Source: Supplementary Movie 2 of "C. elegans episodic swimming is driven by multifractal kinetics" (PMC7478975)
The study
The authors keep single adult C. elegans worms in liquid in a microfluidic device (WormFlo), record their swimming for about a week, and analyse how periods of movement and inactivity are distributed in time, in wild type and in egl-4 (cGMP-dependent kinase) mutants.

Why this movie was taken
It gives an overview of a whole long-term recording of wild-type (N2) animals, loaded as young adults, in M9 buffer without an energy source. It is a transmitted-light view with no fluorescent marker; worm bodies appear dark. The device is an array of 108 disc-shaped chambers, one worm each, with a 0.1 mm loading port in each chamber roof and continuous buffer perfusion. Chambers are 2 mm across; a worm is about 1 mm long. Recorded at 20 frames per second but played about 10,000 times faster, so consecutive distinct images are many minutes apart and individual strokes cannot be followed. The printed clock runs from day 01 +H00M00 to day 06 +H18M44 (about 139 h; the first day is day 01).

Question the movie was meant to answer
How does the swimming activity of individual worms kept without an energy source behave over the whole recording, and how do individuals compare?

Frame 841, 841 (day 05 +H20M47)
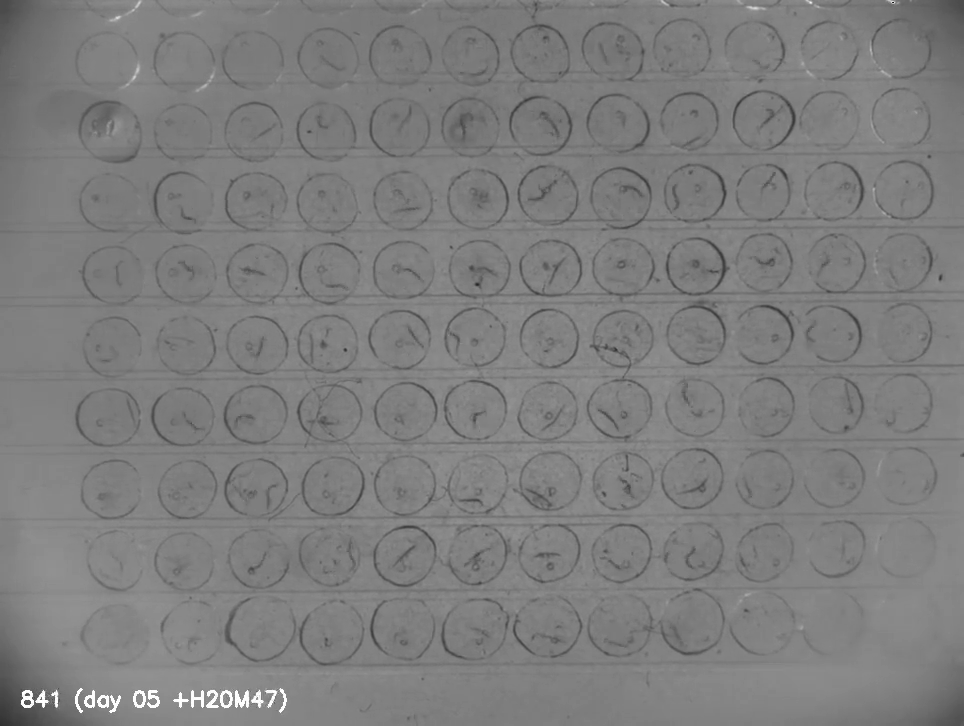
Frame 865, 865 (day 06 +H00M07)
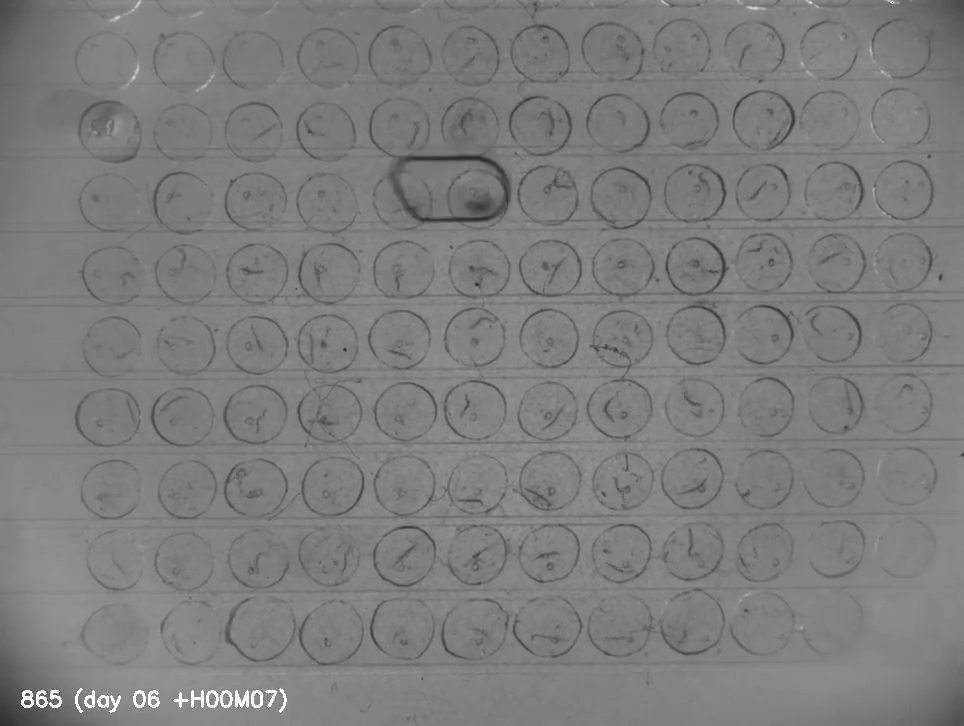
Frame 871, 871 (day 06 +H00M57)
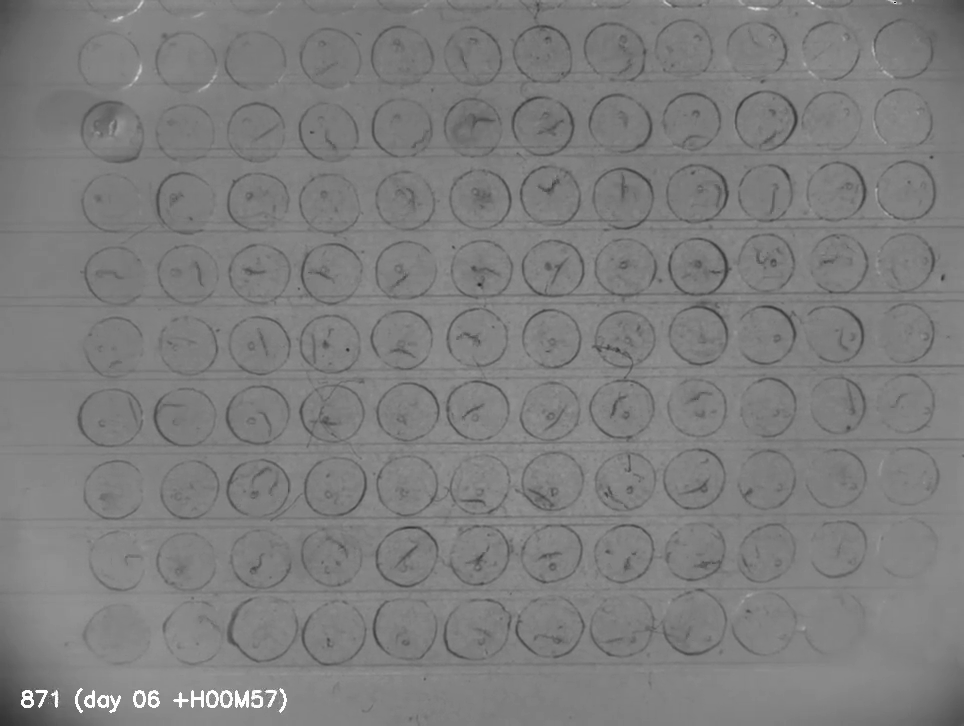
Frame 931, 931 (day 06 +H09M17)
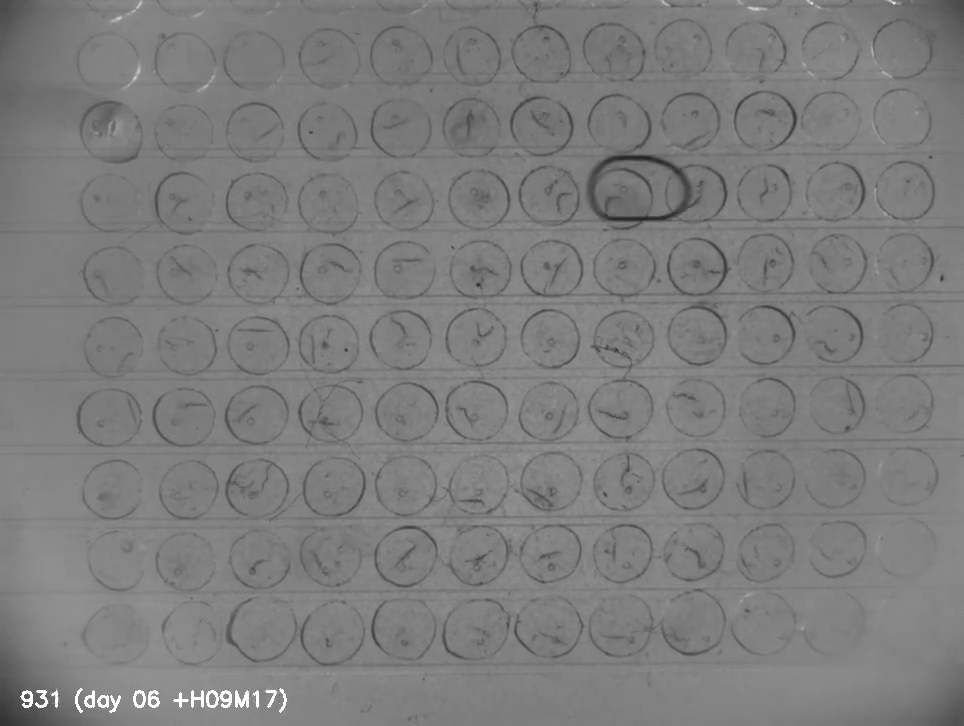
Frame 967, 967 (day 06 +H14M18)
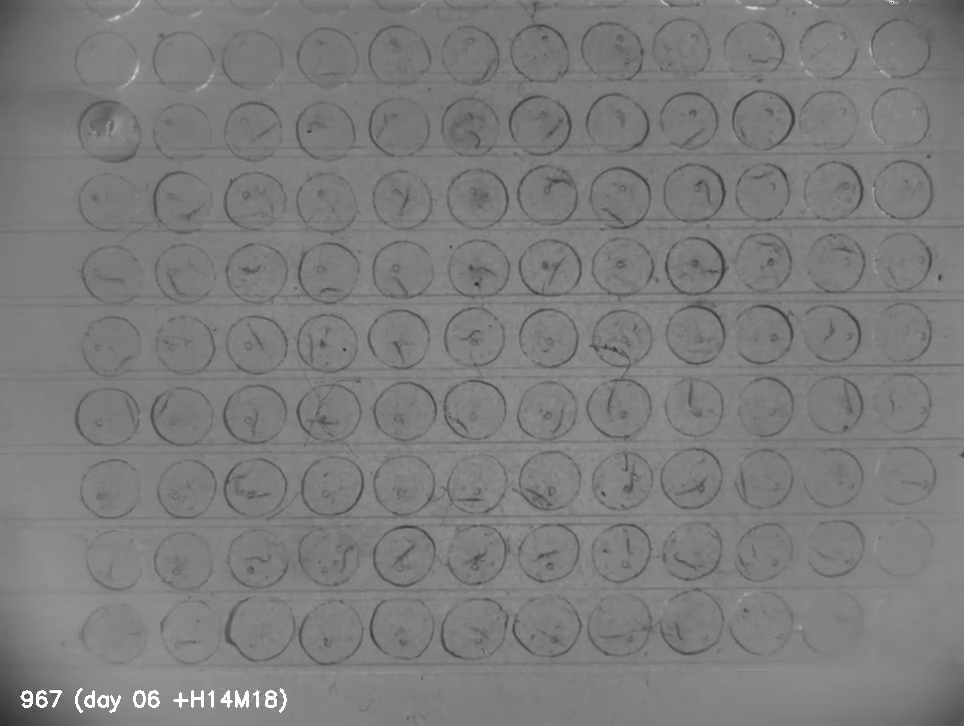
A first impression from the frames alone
Passing bubbles may act as an accidental arousal test that separates resting worms from unresponsive ones. Seen: the third row's fifth worm lay nearly straight in one place for hours, was covered by a probable bubble at about 120 h, and took a curved posture elsewhere at least 17 min after the bubble cleared. It then moved in spells for about eight hours. The fifth row's second and sixth row's seventh bodies were also covered by bubbles during long arrests and showed no bending afterwards. The second row's third body began turning after a brief recording gap near day 03 +H17. Known: a sleep-like state in worms is defined partly by reversibility on stimulation. Inference: shear or a short gas change may wake a quiescent animal but not a dead or trapped one. One recovery could be coincidence, and the delay weakens a direct cause.

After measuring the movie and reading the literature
Passing bubbles do not detectably wake resting worms
One starved worm moved again 33 to 50 minutes after an air bubble was seen over its chamber, but it was the only one of 12 to 13 still chambers to do so, and around 11 bubble sightings resting worms resumed moving no more often than chance allows, so the movie gives no good evidence that bubbles wake them.

The decisive test cannot be run here. It needs each bubble passage and each movement timed at 20 frames per second; this movie gives one image per 17 minutes. No known waking stimulus is present either, so the substitute test below has no positive control.

What is seen: the fifth worm of row 3 lay unchanged from frame 841 to 869, about 3.9 h, with 0 px of change across the bubble at 865. By 871 it was curved and elsewhere, then moved in spells. It was still in both samples after the bubble, so movement came 33 to 50 minutes later. Published arousal in chips takes seconds.

Only 1 of 3 comparison animals fits the first reader's description. Row 5 chamber 2 was inert around its bubble. Row 6 chamber 7 was turning slowly before its bubble and moved much more later. Row 2 chamber 3 began turning after blank frame 469 as a straight body. The inert row 5 chamber 2 body shifted then too, but the array-wide count did not rise, so passive displacement is undecided.

I found 11 channel-bubble sightings. Still chambers resumed within about an hour in 28 of 515 cases (5.4%), against 4.9% at matched times. Among those that moved again later, 43.8% (n=64) resumed against 42.7% expected, p=0.43; in the interval nearest the bubble it was 15.6% against 21.6%. Directly under a sighted bubble, 1 of 12 to 13 still chambers resumed: the reported worm.

Against my reading, longer-rested chambers resumed more often after bubbles: 37.8 against 33.6% (n=37, p=0.31) and 26.9 against 22.7% (n=26, p=0.35) in a check. The uncorrected first version gave a larger gap, up to 18.2 against 7.6% (n=22). A modest effect is therefore not excluded.

All rows share one serpentine path under a membrane, and bubbles pass chambers one by one, in about a second in Fig. S4E. Unseen passages must dilute the comparison, and a photographed chamber is not uniquely exposed (inference).

The paper masks bubbles as artefacts and shows long rests ending spontaneously (Fig. 2). The nearest opened study, PMC6834590, already shows mechanical waking in a chip with controlled pulses. Only the idea of using bubbles would be new, and it is untested.

Conclusion, for this one worm: most likely a rest bout that ended by chance after a bubble (85%). Bubble arousal is possible but unsupported (7%). Cause and mechanism are untested.

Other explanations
A. Bubble-evoked arousal (about 7%). For: order of events in one animal; a non-significant excess after long rests (see above); valve-delivered mechanical pulses wake quiescent worms (PMC6834590). Against: 33-50 min delay; no raised rate in the interval nearest the bubble; 1 of 12-13 covered chambers; a membrane lies between channel and chamber.
B. Passive displacement by flow or a jolt (about 3% for row 3 chamber 5, which takes different curved postures at 871-881). Undecided for row 2 chamber 3: straight body, and the inert row 5 chamber 2 body shifted at the same time, but the array-wide count was not raised.
C. Stirring before the bubble or between samples (about 5%). Not excluded at 17-min sampling; 14 intervals with almost no change make it unlikely.
Confounder: unseen bubbles in control times dilute any effect. One sighting probably means exposure of many chambers along the single serpentine path (inference).

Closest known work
Nearest opened: PMC6834590 (passages): quiescent worms in microfluidic chambers wake to deliberate valve pulses, less so to weak pulses. Same: mechanical arousal in a chip. Differs: calibrated stimulus, brief sleep, no bubbles, no days-long starvation. 
PMC7939084 (passages): sleeping adults respond to a chemical pulse in about 6 s, and flow disturbance can cause twitches that do not end sleep. Differs: no bubbles or long starvation.
PMC7478975 (source, opened): same recording; spontaneous alternation; bubbles only as artefact.
PMC2834598 (opened by keyword only, returned references; abstract read): swimming/quiescence in liquid and egl-4.
PMC7057961 (abstract only): quiescence after mild arousal.
Left as new: only the untested idea of using bubbles as the stimulus. No new result is shown.

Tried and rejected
First motion script gave no output, replaced. Measure: locally re-aligned, band-passed frame differences; swimming worms give about 150-300 px, still ones 0. Blind to covered chambers at the bubble frame, so a skip-frame difference was used. Drift aligned; one black frame, no duplicates. Bubbles found by local background difference; five passages beyond the reader's list (125, 483, 565, 905, 945) confirmed by eye. Event test run at two thresholds and three prior-rest lengths, then with a corrected later-movement filter and permuted times. Weaknesses: windows overlapping another sighting were dropped, so stricter criteria use fewer cases; cases within one sighting are not independent; the filter admits drifting straight bodies; dead and empty chambers not scored by eye; chamber (3,1) centre set by hand. No positive control for arousal exists in the movie, so the test was not shown to detect a real waking stimulus.

